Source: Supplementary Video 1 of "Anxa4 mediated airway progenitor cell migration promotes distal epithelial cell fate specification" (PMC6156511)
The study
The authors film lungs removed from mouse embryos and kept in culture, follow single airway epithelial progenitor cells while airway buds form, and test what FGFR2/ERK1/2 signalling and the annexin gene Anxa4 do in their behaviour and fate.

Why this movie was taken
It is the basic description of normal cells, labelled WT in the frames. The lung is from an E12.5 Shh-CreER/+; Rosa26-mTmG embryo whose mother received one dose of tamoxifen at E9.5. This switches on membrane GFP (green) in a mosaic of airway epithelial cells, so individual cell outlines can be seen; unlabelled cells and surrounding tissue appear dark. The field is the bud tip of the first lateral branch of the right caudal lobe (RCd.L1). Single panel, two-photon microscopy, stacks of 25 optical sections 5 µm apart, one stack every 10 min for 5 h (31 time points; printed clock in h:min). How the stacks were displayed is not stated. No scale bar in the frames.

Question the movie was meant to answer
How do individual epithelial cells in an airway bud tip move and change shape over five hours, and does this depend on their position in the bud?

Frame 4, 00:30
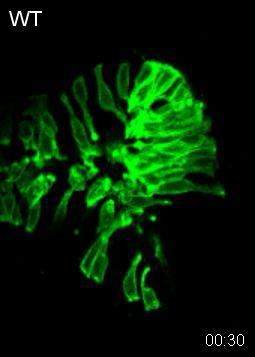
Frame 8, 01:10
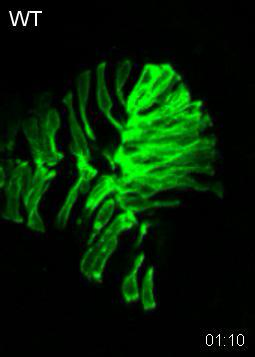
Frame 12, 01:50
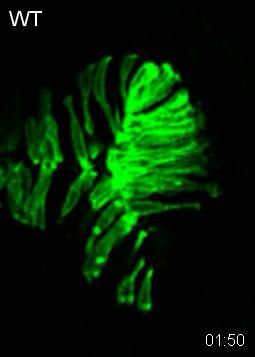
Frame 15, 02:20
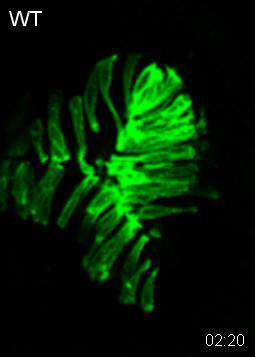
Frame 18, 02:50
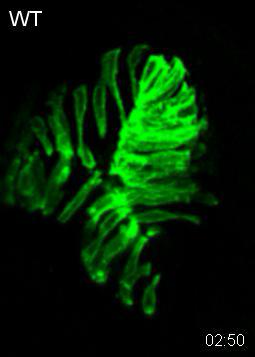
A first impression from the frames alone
The lumen narrows before the bud widens, then reopens as the tip cluster's apical face goes from bulging to straight. Seen: a dark luminal space lies in front of the cluster at 00:20-00:50. It shrinks to a slit by about 01:30-02:00, when the cluster's apical face bulges toward the stalk and apical ends of opposite flanks meet. From about 02:20 the space reappears, the opposed flank ends are clearly apart by about 03:00, and the cluster's apical border becomes long and nearly straight. Nearly all the widening noted earlier falls in this second phase. Inference: a narrowing-then-dilation sequence may precede bifurcation, driven by lumen fluid pressure, by release of a stalk contraction, or by apical relaxation of tip cells. The notes describe the widening but not this lumen sequence. A drift of the displayed plane could produce part of it.

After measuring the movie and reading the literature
Airway space seems to shut, then reopen
In this one five-hour movie the dark space at the neck of a mouse lung bud shrinks for about two hours and then reappears before most of the widening, but the order is not repeated in the paper's two other widening buds, and one displayed image per time point cannot show whether the airway itself closed.

What cannot be tested comes first: whether the airway lumen really closed. That needs the z-stacks; the movie shows one image per time point and the paper does not say how it was chosen.

What is seen, in one bud: the dark space where stalk meets tip shrinks from about 600 to 190 pixels by frames 11-16 and returns to 700 by the end, in 25 of 25 shifted boxes. The tip cluster's apical face moves toward the stalk and back, and its gap to the facing cells goes from roughly 30 to under 10 and back to 15-20 pixels. Flank ends touch from about 00:30-00:40, earlier than reported, and part by about 03:00. The bud is no taller at frame 10 than at the start and widens afterwards. The first reader's description is therefore sound, with two limits. Unlabelled cells are as dark as lumen, and 37% of other boxes dip as much. Measured over the whole interior of the bud, darkness does not rebound at 02:20 but keeps falling to frames 24-26, so the reopening is local.

What fails is the meaning. The order, narrowing before widening, holds in 1 of 3 widening buds. The control and the Anxa4 mutant have each widened by 27-50 pixels by frame 15, before their lumen minimum at frames 17-22 and 19; the Fgfr2 mutant shows a fall and partial return with little widening. Nothing in the data bears on pressure, contraction or apical relaxation.

What causes the dip is undecided. In the two mutants the lumen fills with end-on cells of its roof or floor, as expected if a thin lumen flattens or the section shifts. The main movie differs: its junction fills with side-on cells. A plane that left and came back should restore the early image, yet patch similarity falls smoothly from 0.93 to 0.60 with no recovery. So a simple focus excursion is unlikely; slow drift, tilt, flattening or local cell rearrangement remain. The cleft cluster also thins from 93-110 to 68 pixels, in keeping with the shorter cleft cells in Fig 1G.

The paper prints this movie in Fig 1C without discussing the lumen; Fig 3B and Fig s1C show the other three. The nearest known result is PMC8126414: narrow, dynamically changing lumina in live mouse lung explants. Only the timing in this one bud is new, and it did not repeat.

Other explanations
(1) Real narrowing then dilation as a preparatory step, by pressure, contraction release or apical relaxation: about 8%. For: order in 1 movie. Against: order absent in 2 of 3 widening buds; dip with little widening in Fgfr2cKO; no pressure, muscle or luminal marker.
(2) Real local in-plane closing and opening from rearrangement: cells crowd the junction, then the cleft cluster thins and the daughter tips separate; a consequence of budding, not a trigger: about 25%. For: consistent cell patterns through the dip, face shift and thinning, cleft cells shorter than tip cells in the paper (Fig 1G). Against: cluster is up to about 85 µm thick by the scale bar versus 35-39 µm reported cell length, so it contains overlapping or oblique cells; box-free interior does not reopen with it.
(3) Mostly a mosaic or threshold effect (labelled cells moving over dark gaps): about 5%. For: 37% of other boxes dip. Against: face-to-cell gap and flank ends agree.
(4) Peristalsis: about 2%; one slow cycle over hours is not a peristaltic rhythm (inference).

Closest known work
Nearest: PMC8126414 (opened). Cultured embryonic mouse lung tubes have closely opposed apical sides and 'dynamic collapsed morphologies' in light-sheet time-lapse, with wider lumina at branch points and tips. Same: narrow, changing lumen in live explants. Different: passages read do not describe closing then opening before tip splitting; that timing, in one bud and one section, is all that is left as new here.
PMC9536751 (opened): chick explants; blocking secretion collapses airways and promotes FGF10-bead-induced buds, raising secretion dilates and suppresses them. Related link between lumen and budding, different species and manipulation.
PMC4493131 (opened): modelling of peristaltic partial occlusion; not this slow sequence.
PMC9901166 (opened): luminal fluid composition alters branching in explants; no such time course in passages read.
PMC10300433, PMC10112963 (abstracts only): mammary bifurcation, slow cells at the cleft; abstracts do not mention the lumen.

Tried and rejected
My first reading, that the dip is an imaging artefact, was dropped as a verdict: the plane-returns test gave no recovery of similarity, and the main movie does not fill with end-on cells as the mutants do. Parabola fit of the face: too noisy. First gap measure over a wide row range mixed lumen and unlabelled cells and showed only a weak dip; replaced in a check. First bud height was clipped at 344 px in the 420-px movies; redone in a check. Counting small end-on profiles was uninformative. Boxes in the other movies were placed on initially open lumen, a selection effect; the box-free measure was added to check. Literature searches for lumen dynamics before bifurcation found no direct match.

